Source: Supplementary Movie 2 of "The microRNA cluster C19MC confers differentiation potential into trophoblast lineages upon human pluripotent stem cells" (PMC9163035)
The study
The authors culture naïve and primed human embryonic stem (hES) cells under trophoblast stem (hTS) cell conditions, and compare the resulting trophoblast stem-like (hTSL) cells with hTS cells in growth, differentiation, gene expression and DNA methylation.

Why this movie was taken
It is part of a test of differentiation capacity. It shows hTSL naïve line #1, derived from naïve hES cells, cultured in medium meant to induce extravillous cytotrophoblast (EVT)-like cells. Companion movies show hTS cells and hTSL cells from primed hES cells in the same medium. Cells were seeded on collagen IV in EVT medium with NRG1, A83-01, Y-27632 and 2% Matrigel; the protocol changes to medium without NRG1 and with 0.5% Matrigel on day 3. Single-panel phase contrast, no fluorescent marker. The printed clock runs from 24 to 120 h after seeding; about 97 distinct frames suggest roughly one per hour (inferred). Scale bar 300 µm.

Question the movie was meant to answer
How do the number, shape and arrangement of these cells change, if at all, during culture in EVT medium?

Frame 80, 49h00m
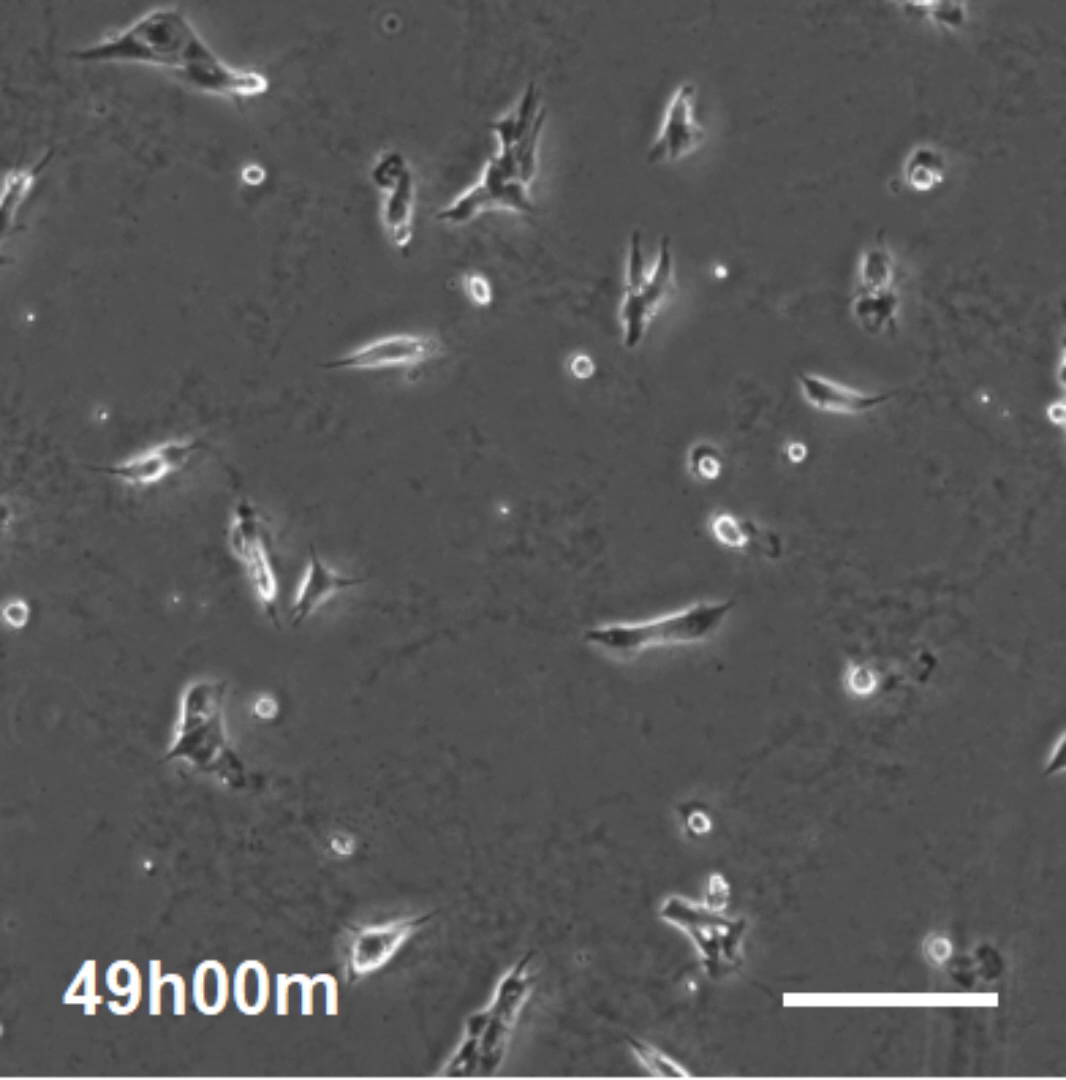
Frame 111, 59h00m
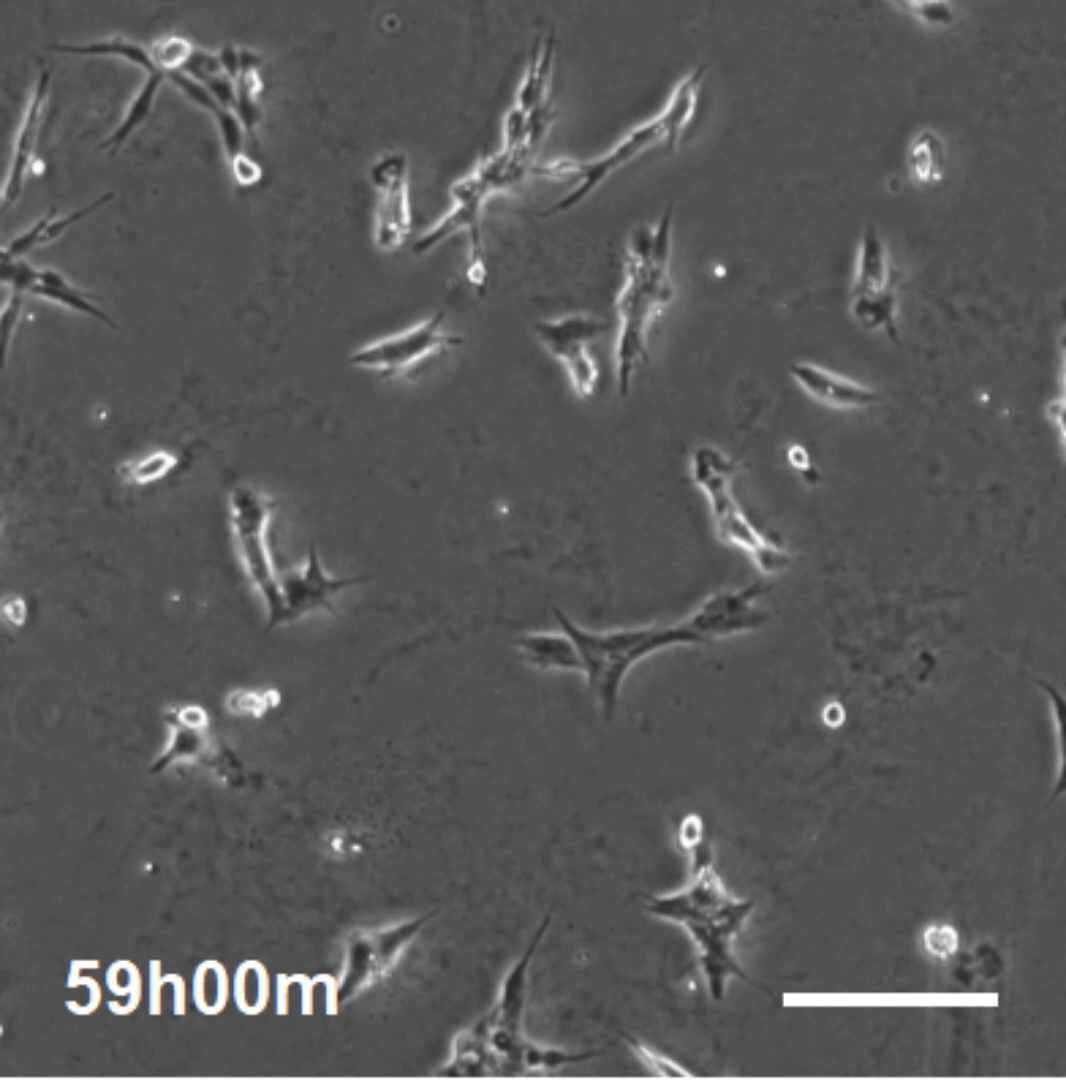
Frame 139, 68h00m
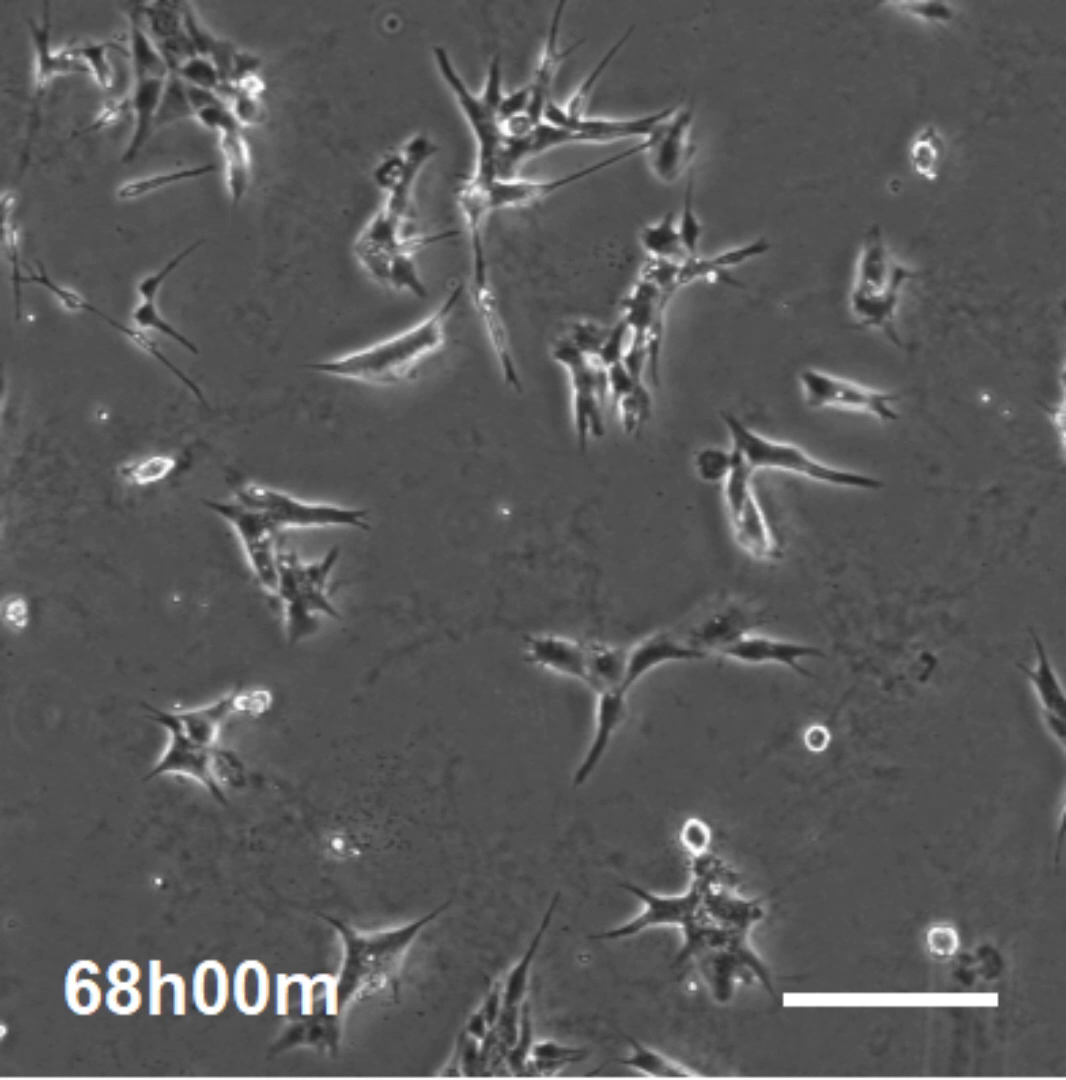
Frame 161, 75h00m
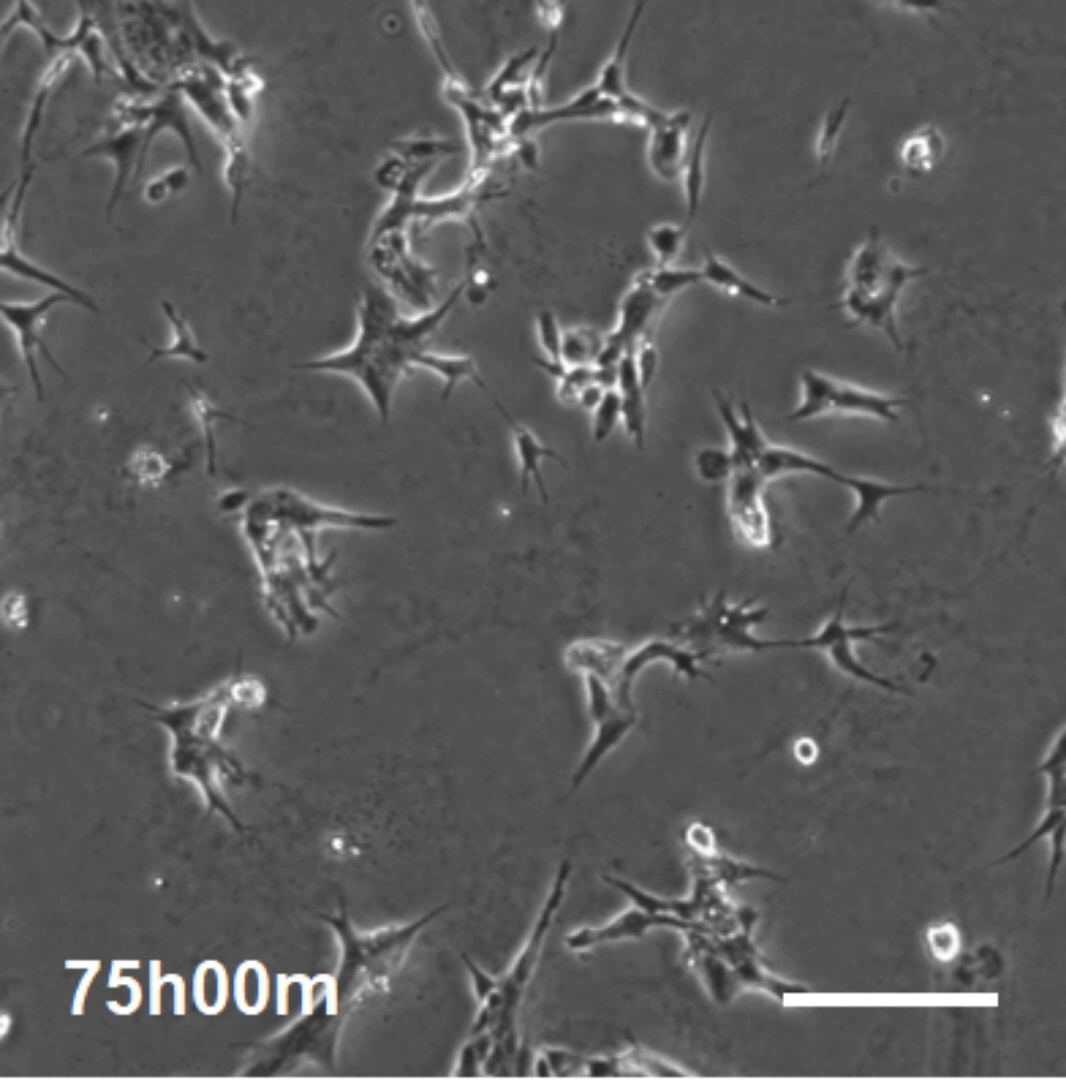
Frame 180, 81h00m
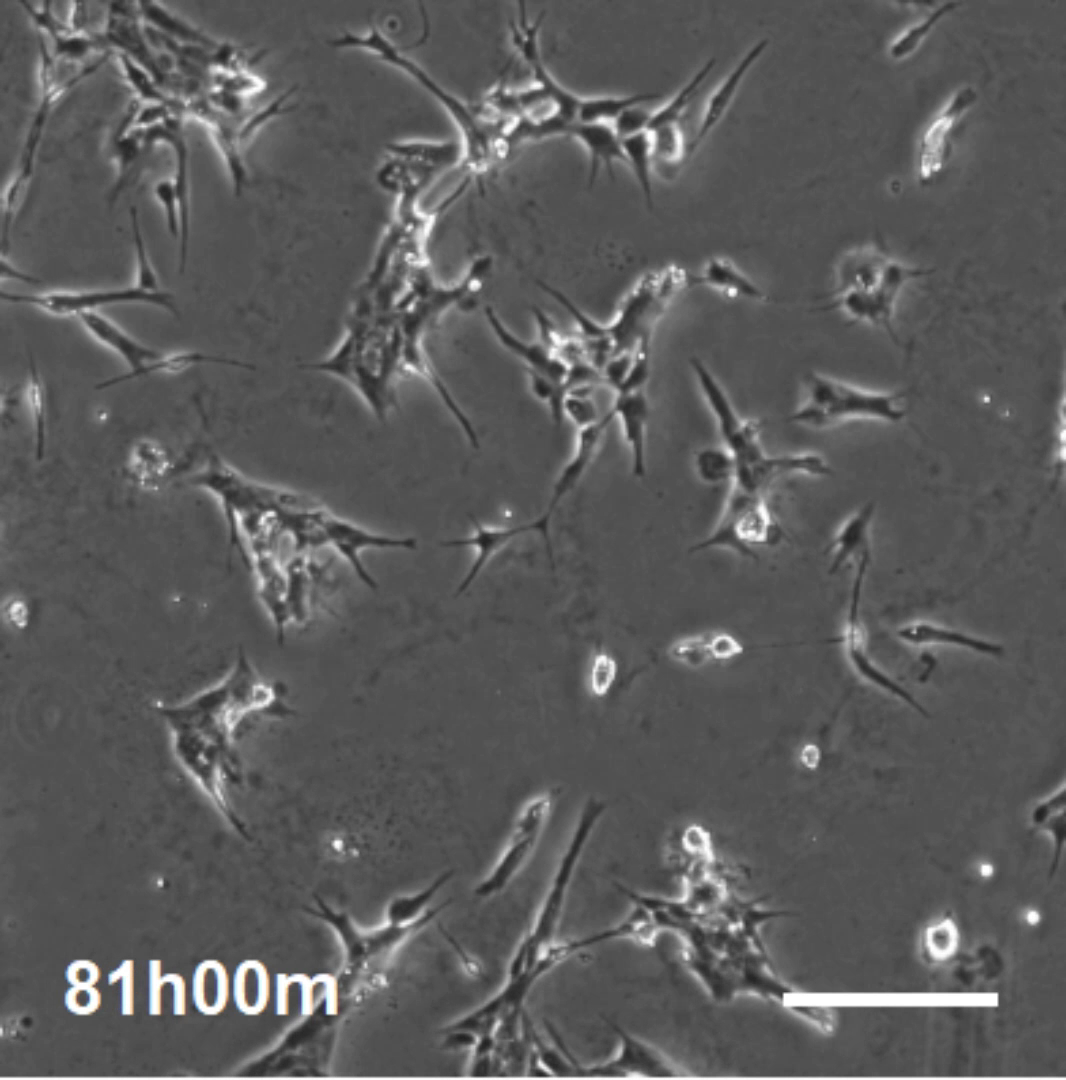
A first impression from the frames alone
Some spread cells stay as resident singles or pairs for days while nearby founders produce large groups. Frames: at least two spread cells or small units right of the central cluster stay near their positions from about 49 h to 120 h and give at most a few bodies, and the late converter near the upper-right corner remains one bar or a pair from about 81 h. Over the same period the central founders become dense groups under the same medium. Inference: the line may contain a cycling fraction and an arrested fraction, so density could come from few clones; the arrested cells might be the more differentiated ones. Clonal variation, damage or low local density are alternatives.

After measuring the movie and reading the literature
A few cells stay small amid growing neighbours
In one film of placenta-like stem cells told to become invasive cells, 2 of 17 tracked units stay almost in place as a few bodies until the end (a third until about 101 h) while most others become groups, but late spreading, hidden divisions and damage could explain this without a special resting cell type.

Naive-derived trophoblast stem-like cells in medium that induces extravillous trophoblast start as scattered rounded cells, spread one by one, and build a network. Are a few units at the right that stay small a resting class? The decisive tests (nuclear reporter, lineage, EdU, HLA-G) cannot be run on this unlabelled film, so the cause stays untested.

What is seen: of 17 units identified at 68 h, two (A, B) stay small and nearly in place to 120 h, and a third (C) to about 101 h. Of 302 frames, 97 are distinct, with little drift. B has two bodies from about 31 to 76 h and perhaps two to four at the end. C spreads at about 47 h and is one outline to about 75 h. A spreads only at 79-81 h and then stays a bar with a vacuolated companion. Centroids move 18-58 um, while textured cover of the field rises from 12.7% at 48 h to 53% at 120 h.

What weakens arrest: C shows two or three dark lobes by 81-85 h, and B's upper body rounds and respreads at 78-83 h, both compatible with division. A bar elsewhere looked as inert from 46 to 70 h and was in a several-cell group by 76-79 h; an hTS unit did likewise. Of the six small units at 68 h, two others ended granular, and A carries debris, so damage is live.

What goes against my ordinary reading: sizes are over-dispersed (variance/mean 3.0). One regular shared cycle fits poorly at 68 h (0.0045), and C and B are improbable under 18-22 h cycles; a memoryless rate fits at 68 h (0.36) but less well under assumed 120 h means. Merged units, body counts and post-hoc choice limit these tests. B and C probably grow slower than average; why is unknown.

Few clones supplying the density is disfavoured: about 11 of 17 units had more than two bodies at 68 h. In the hTS movie there is one untracked candidate, and other small units are granular, dying or late expanders. The primed movie cannot test it.

The paper reports only bulk differentiation; Fig. 2b shows the units unmarked, and Figs 4, 5 and Supplementary Fig. 5 compare lines. Coexisting dividing and non-dividing cells on this path are known from placenta.

My reading: founder variation in spreading, viability and division, about 65%.

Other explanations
1. A truly arrested or much slower sub-fraction among viable spread cells: about 20%. For: B's low output over about 90 h, C's low output and enlargement, the model result against one shared regular cycle. Against: possible divisions in B and C; only 2-3 units. That such cells are more differentiated is untested; 91.2% of the bulk EVT-hTSLnaive population is HLA-G positive (Fig. 2c), so non-expansion is not needed for that state.
2. Damage as sole cause: about 10%. For: A's vacuolated companion; 150,460 and 690,150 px units ended granular. Against: C looks healthy.
3. Daughters leaving: under 5%. For: slender cells migrate through the right side. Against: none seen leaving A; hourly sampling and contacts leave B and C open.
4. Low local density: cannot be separated. Against: an equally isolated founder at about 630,630 px made about five to six bodies by 68-72 h.
5. Density from few clones (reader's idea): disfavoured; about 11 of 17 units had more than two bodies at 68 h.

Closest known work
Nearest opened: PMC6200260 (Velicky 2018, passages): proximal column cells proliferate, HLA-G-positive cells do not divide, EVTs endoreduplicate, then stop replicating and become senescent (EdU 55%, 20%, 0.5%). Same: dividing and non-dividing cells coexist on the EVT path. Left as new: only that 2-3 founders of one naive-derived line stay small in live film, cause untested.
PMC9163035 (source, opened): same movie, bulk only.
PMC8446284 (Morey 2021, opened, passages): primary EVTs tetraploid and senescent; three hTSC lines showed no increase in hyperdiploid cells after five days of EVT differentiation, which weighs against reading C's enlargement as endoreduplication.
PMC13293087 (Fu 2026, opened, passages): TS lines differ in doubling time (about 20-41 h) and EVT capacity; between lines, not between founders.
PMC12143156 (opened, passages): abstract ties GCM1 and CDKN1C to differentiation and contact inhibition in hTSCs; bulk.
PMC6447157, PMC11098754 (title and abstract only): heterogeneity within stromal colonies and wide clone-size variation in cerebral organoids.

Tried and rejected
Drift or repeated frames as the cause: rejected. Texture mask as a clone-size proxy: sees the visible positive (field cover up eightfold) and the negative (primed movie flat), but neighbours enter the boxes late and hTS cover jumps from 57.6 to 82.6% at 96-104 h, likely a threshold or brightness effect, so not used for late comparison. Growth model: kept as a guide only; counts by eye, units not lineages, 120 h means assumed. Late census: groups already merged at 90-98 h, so per-founder counts could not be extended. Full lineage trees: not possible.

